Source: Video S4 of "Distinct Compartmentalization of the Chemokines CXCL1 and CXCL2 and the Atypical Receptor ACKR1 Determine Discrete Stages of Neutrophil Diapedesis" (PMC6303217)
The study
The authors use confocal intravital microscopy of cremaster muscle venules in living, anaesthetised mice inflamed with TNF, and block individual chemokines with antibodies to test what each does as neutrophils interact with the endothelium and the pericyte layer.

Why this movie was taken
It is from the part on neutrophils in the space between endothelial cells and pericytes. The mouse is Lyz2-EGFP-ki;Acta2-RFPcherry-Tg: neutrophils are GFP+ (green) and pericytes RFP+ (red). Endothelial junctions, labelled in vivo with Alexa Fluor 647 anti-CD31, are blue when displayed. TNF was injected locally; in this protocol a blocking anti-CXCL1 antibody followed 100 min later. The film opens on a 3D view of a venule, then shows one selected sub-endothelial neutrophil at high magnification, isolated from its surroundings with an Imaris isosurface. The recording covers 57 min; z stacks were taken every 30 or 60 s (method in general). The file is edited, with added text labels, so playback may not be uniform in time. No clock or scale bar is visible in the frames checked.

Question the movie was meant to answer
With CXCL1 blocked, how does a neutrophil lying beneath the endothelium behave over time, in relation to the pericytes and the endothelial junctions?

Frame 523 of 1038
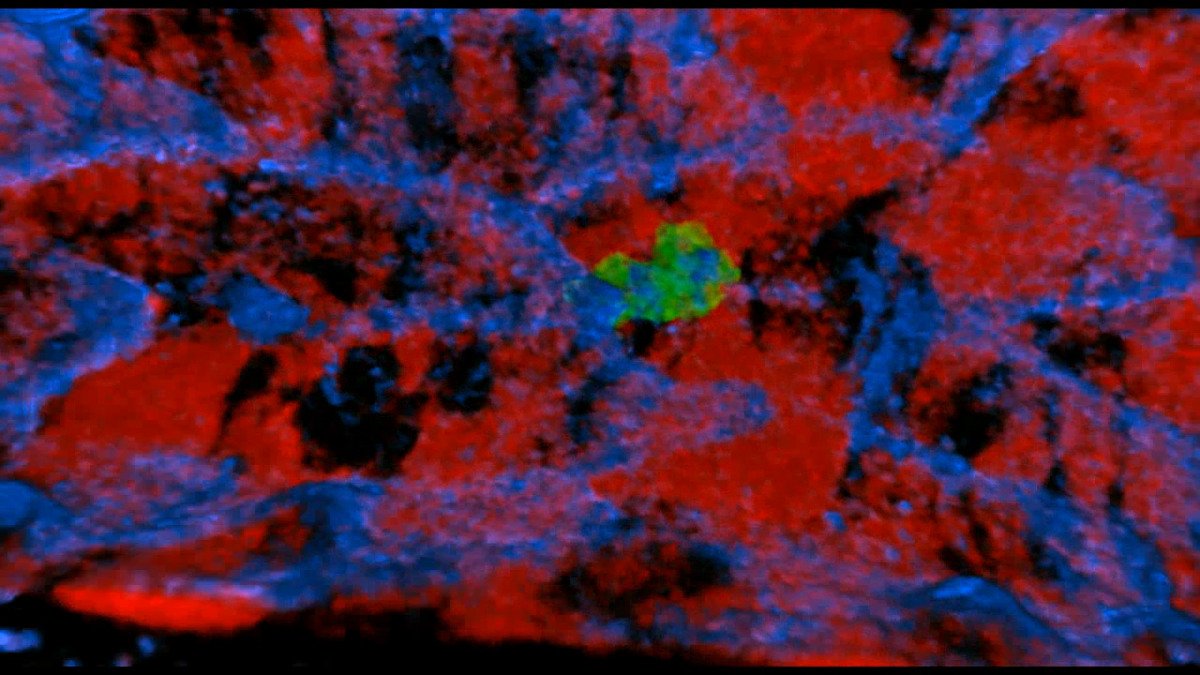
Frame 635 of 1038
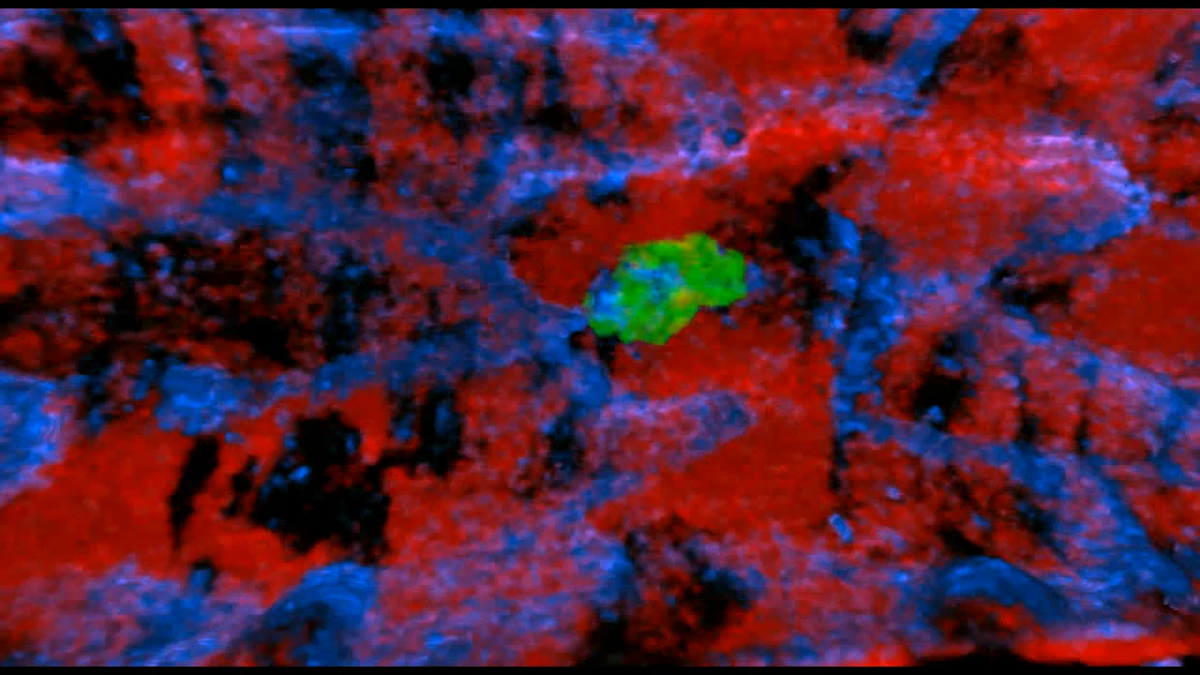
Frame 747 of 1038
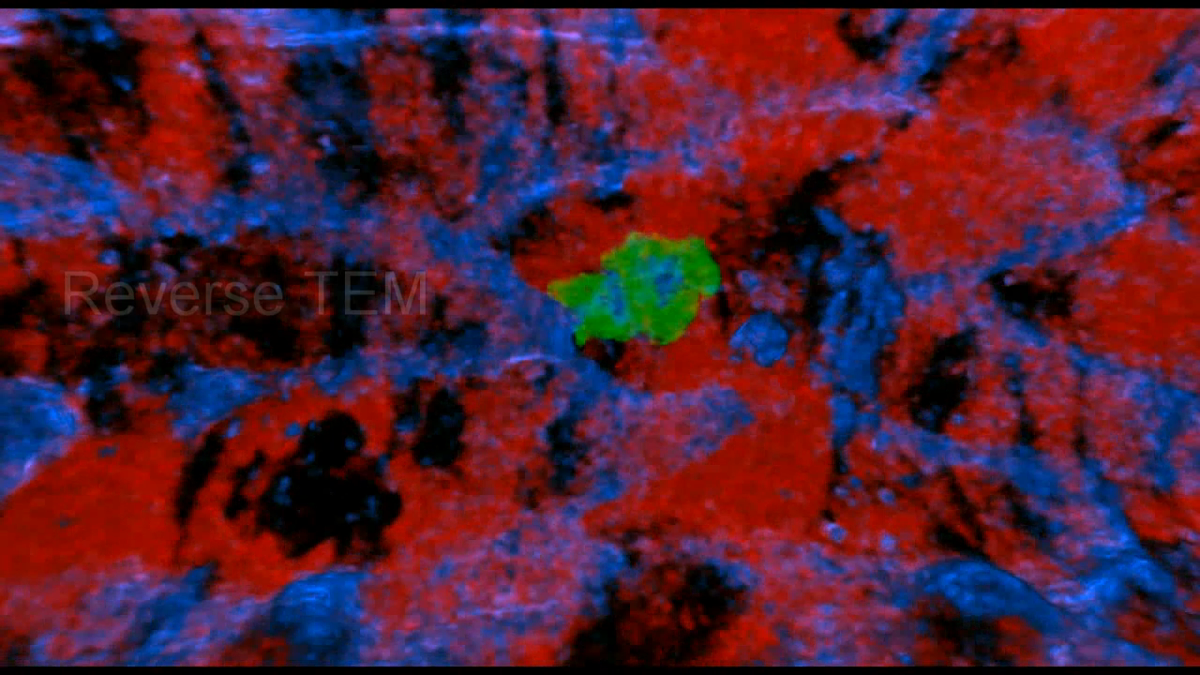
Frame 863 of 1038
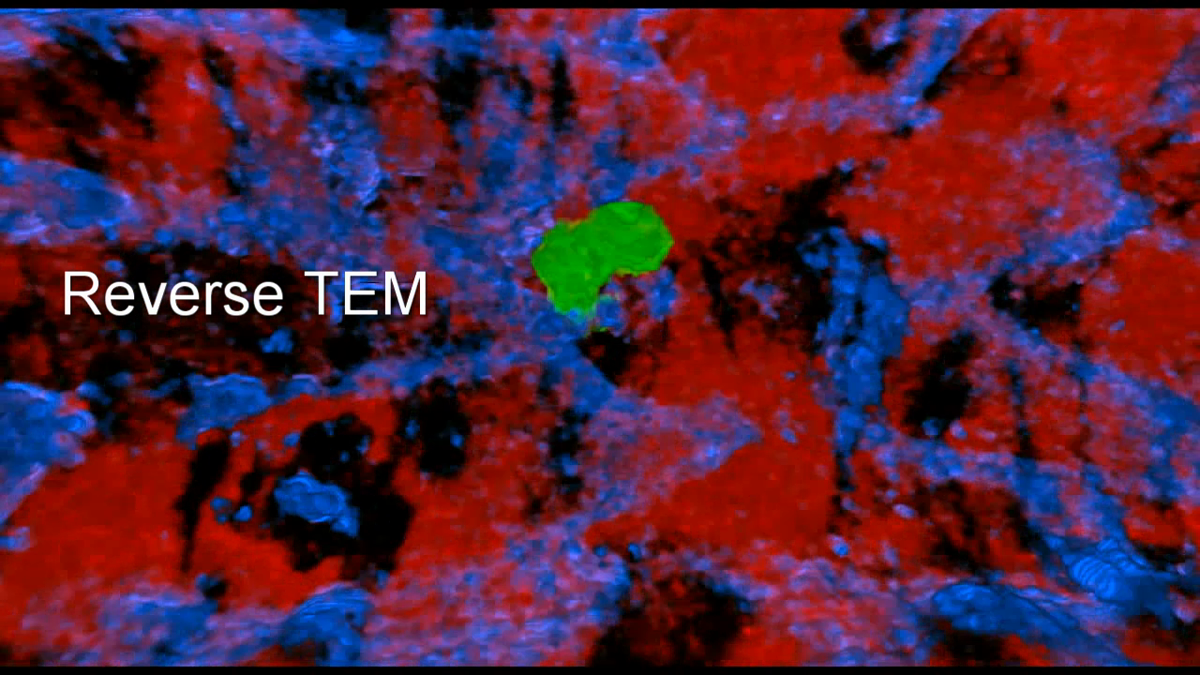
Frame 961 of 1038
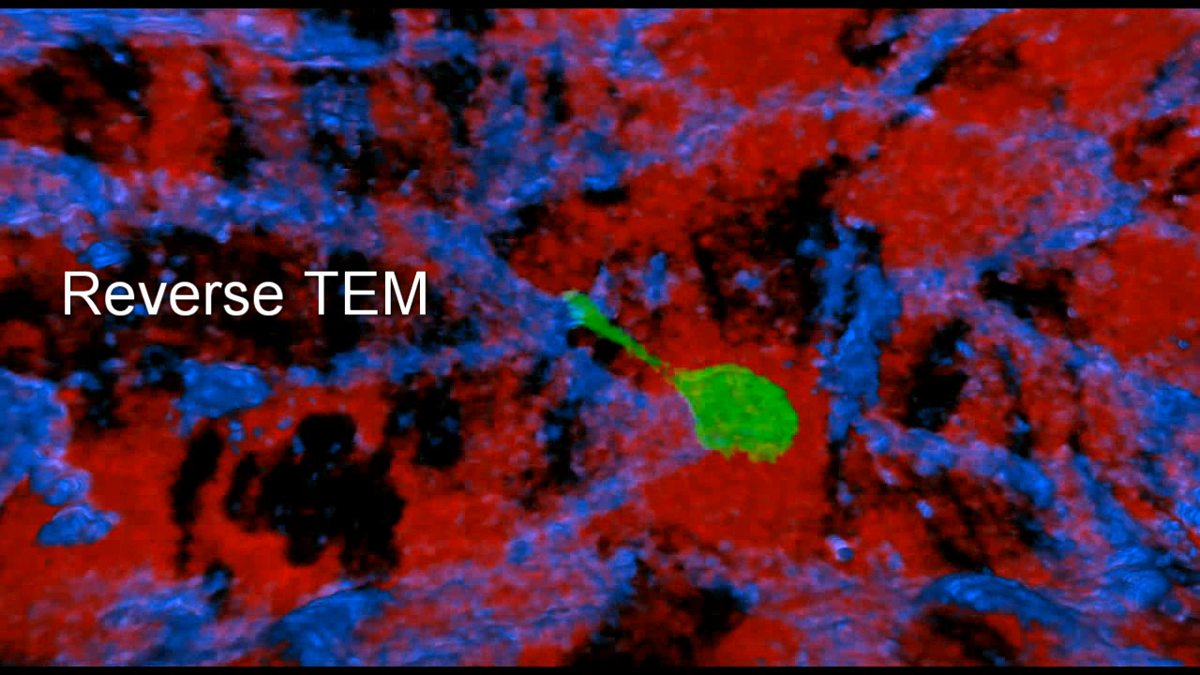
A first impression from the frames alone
After emerging, the body pivots more than half a turn around one anchored point before pulling away. Seen: the body lies first on the side of the corner away from the large pericyte gap, then swings over the top of the corner, then to the gap side over its old site, and finally pulls off obliquely. The veiled rear stays at nearly the same place throughout. The sweep runs in one rotational sense rather than back and forth, unlike the earlier sub-endothelial probing. Inference: the front is motile but the cell is leashed by its rear, so it sweeps the surface around the anchor until it can stretch away. Shear could also rotate a tethered body, which would make the final direction a readout of flow.

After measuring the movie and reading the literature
Returning neutrophil swings around its exit hole
In one filmed white blood cell that backed out of a vessel wall into the bloodstream side, the body swung about three-quarters of a turn around the exit point over eight minutes, then pulled away on a thin tail that still reached that point.

First, the limits. This is one cell. The tests that would settle the cause (other reverse-migrating cells, blood-flow direction, raw volumes, an adhesion marker) cannot be run on the supplied files, and the only comparable retreating cell does not pivot.

With CXCL1 blocked, the filmed neutrophil stays beneath the endothelium for about three-quarters of an hour and then backs out through a junction corner into the lumen. The paper reports that much. The question is what it does next.

The zoomed section holds 58 distinct volumes, matching 57 min at one per minute. The background is almost still while the cell moves by tens of pixels. The cell begins to emerge at volume 46. By volume 48 its body lies at the lower left of the corner, then left, above, upper right, right (over its former site), lower right and below. About the corner it turns 280 degrees clockwise in eight minutes, 8 of 8 steps in one sense; seven choices of corner give 274-290. In the last minute it jumps away, leaving a thin tail that ends at the corner. The sweep is real and larger than the first reader thought.

Is the rear anchored? The body's long axis points at the corner within 5-10 degrees (median), and not along its path (43 degrees off), as a spoke would and a looping crawler would not. Against this, the spot under the cell in 11 of 12 volumes proves little: the stationary sub-endothelial phase gives 12 of 12. The rear is first a remnant being drawn out and later a mostly unveiled tail whose tip shifts a fifth of a body length. A leash is the best inference. Steady flow alone is unlikely, because the body lies on both sides of the corner along the presumed vessel axis. The one-way sense (post hoc p about 0.008) is suggestive, since small turns can accumulate in one sense in the earlier phase too.

An aborted TEM under anti-CXCL2 also draws a thin tail from its pore but withdraws straight. Tail retention recurs; the pivot does not.

Figure 3H prints the body on one side of the junction at 44-48 min and on the other at 53 min, with straight arrows. Text, legends and supplements mention no turning or held rear. Retained, tethered tails are well known; reverse-TEM papers describe no pivot in the passages read. What is left as new is this one swing: a new case of rear retention.

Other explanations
1. Ordinary luminal crawling that loops back over the pore, with the tail formed only at the end (about 17%). For: rear mostly unveiled and shifting in volumes 52-55; overlap of the spot alone does not exclude it. Against: a crawling cell should point along its path, but the axis is radial.
2. Body steered by junction geometry or by the remaining sub-EC volume while squeezing out (about 12%). For: the anchor is a junction corner and the early phase is the drawing-in of the remnant. Not separable here.
3. Passive swing by blood flow (about 9%). Flow direction could not be read. Against steady flow: the body lies on both sides of the anchor along the presumed (horizontal) vessel axis. Disturbed flow and collisions are not excluded, and the last pull-off may be flow-aligned.
4. Drift, registration or segmentation error (about 2%). Against: drift at most 2.4 px, constant area, overlapping masks.
Chance: sign-flip p 0.008 for 8 of 8 same-sense steps, post hoc. Sub-endothelial comparison: longest same-sense run 3 about the corner, but 5 about the cell's own mean position, with up to 407 deg net in 8 steps because the radius is small. One-way persistence is therefore suggestive, not established.

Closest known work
PMC13694715 (opened): nearest for the mechanism. Luminal neutrophils with tails at least one cell body long tethered to endothelium in wild type, and undulating exaggerated uropods before detachment in GPR84 knockouts. Differs: forward extravasation or luminal cells, no swing around a reverse-exit point in the passages read.
PMC6303217 (opened): source; same cell and event, pivot not described.
PMC8284598 (opened): reverse TEM in aged venules, protrusions sent back into the lumen, loss of directional motility within junctions; no pivot found in the passages read.
PMC4504024 (opened): reverse TEM after ischaemia or LTB4; re-entry from 5 min and leaving at 13 min, a similar dwell; no anchored sweep found in the passages read.
PMC10431918 (opened): rear trapped on the outer side of the wall, CD31 needed for detachment.
PMC3808352 (abstract only): filamin-A in uropod retraction. Woodfin 2011 could not be opened; Hyun 2012 is known only through its citation in PMC13694715.
Left as new: one cell swinging 280 deg about its reverse-exit corner before release.

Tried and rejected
Drift or registration as the cause. Swapped cell or spliced frames: area and overlap continuous except the last jump, bridged by the tail. Choice of anchor: seven tested, same answer. Spot occupancy as proof of anchoring: rejected, since the sub-endothelial phase gives 12 of 12. Dark notch in the blue channel as a pore: rejected, the green body hides blue there. Flow direction from blue debris: no consistent direction seen. Aborted TEM as a second pivot: none. Not possible here: raw volumes, other reverse-TEM cells, flow direction, adhesion markers.

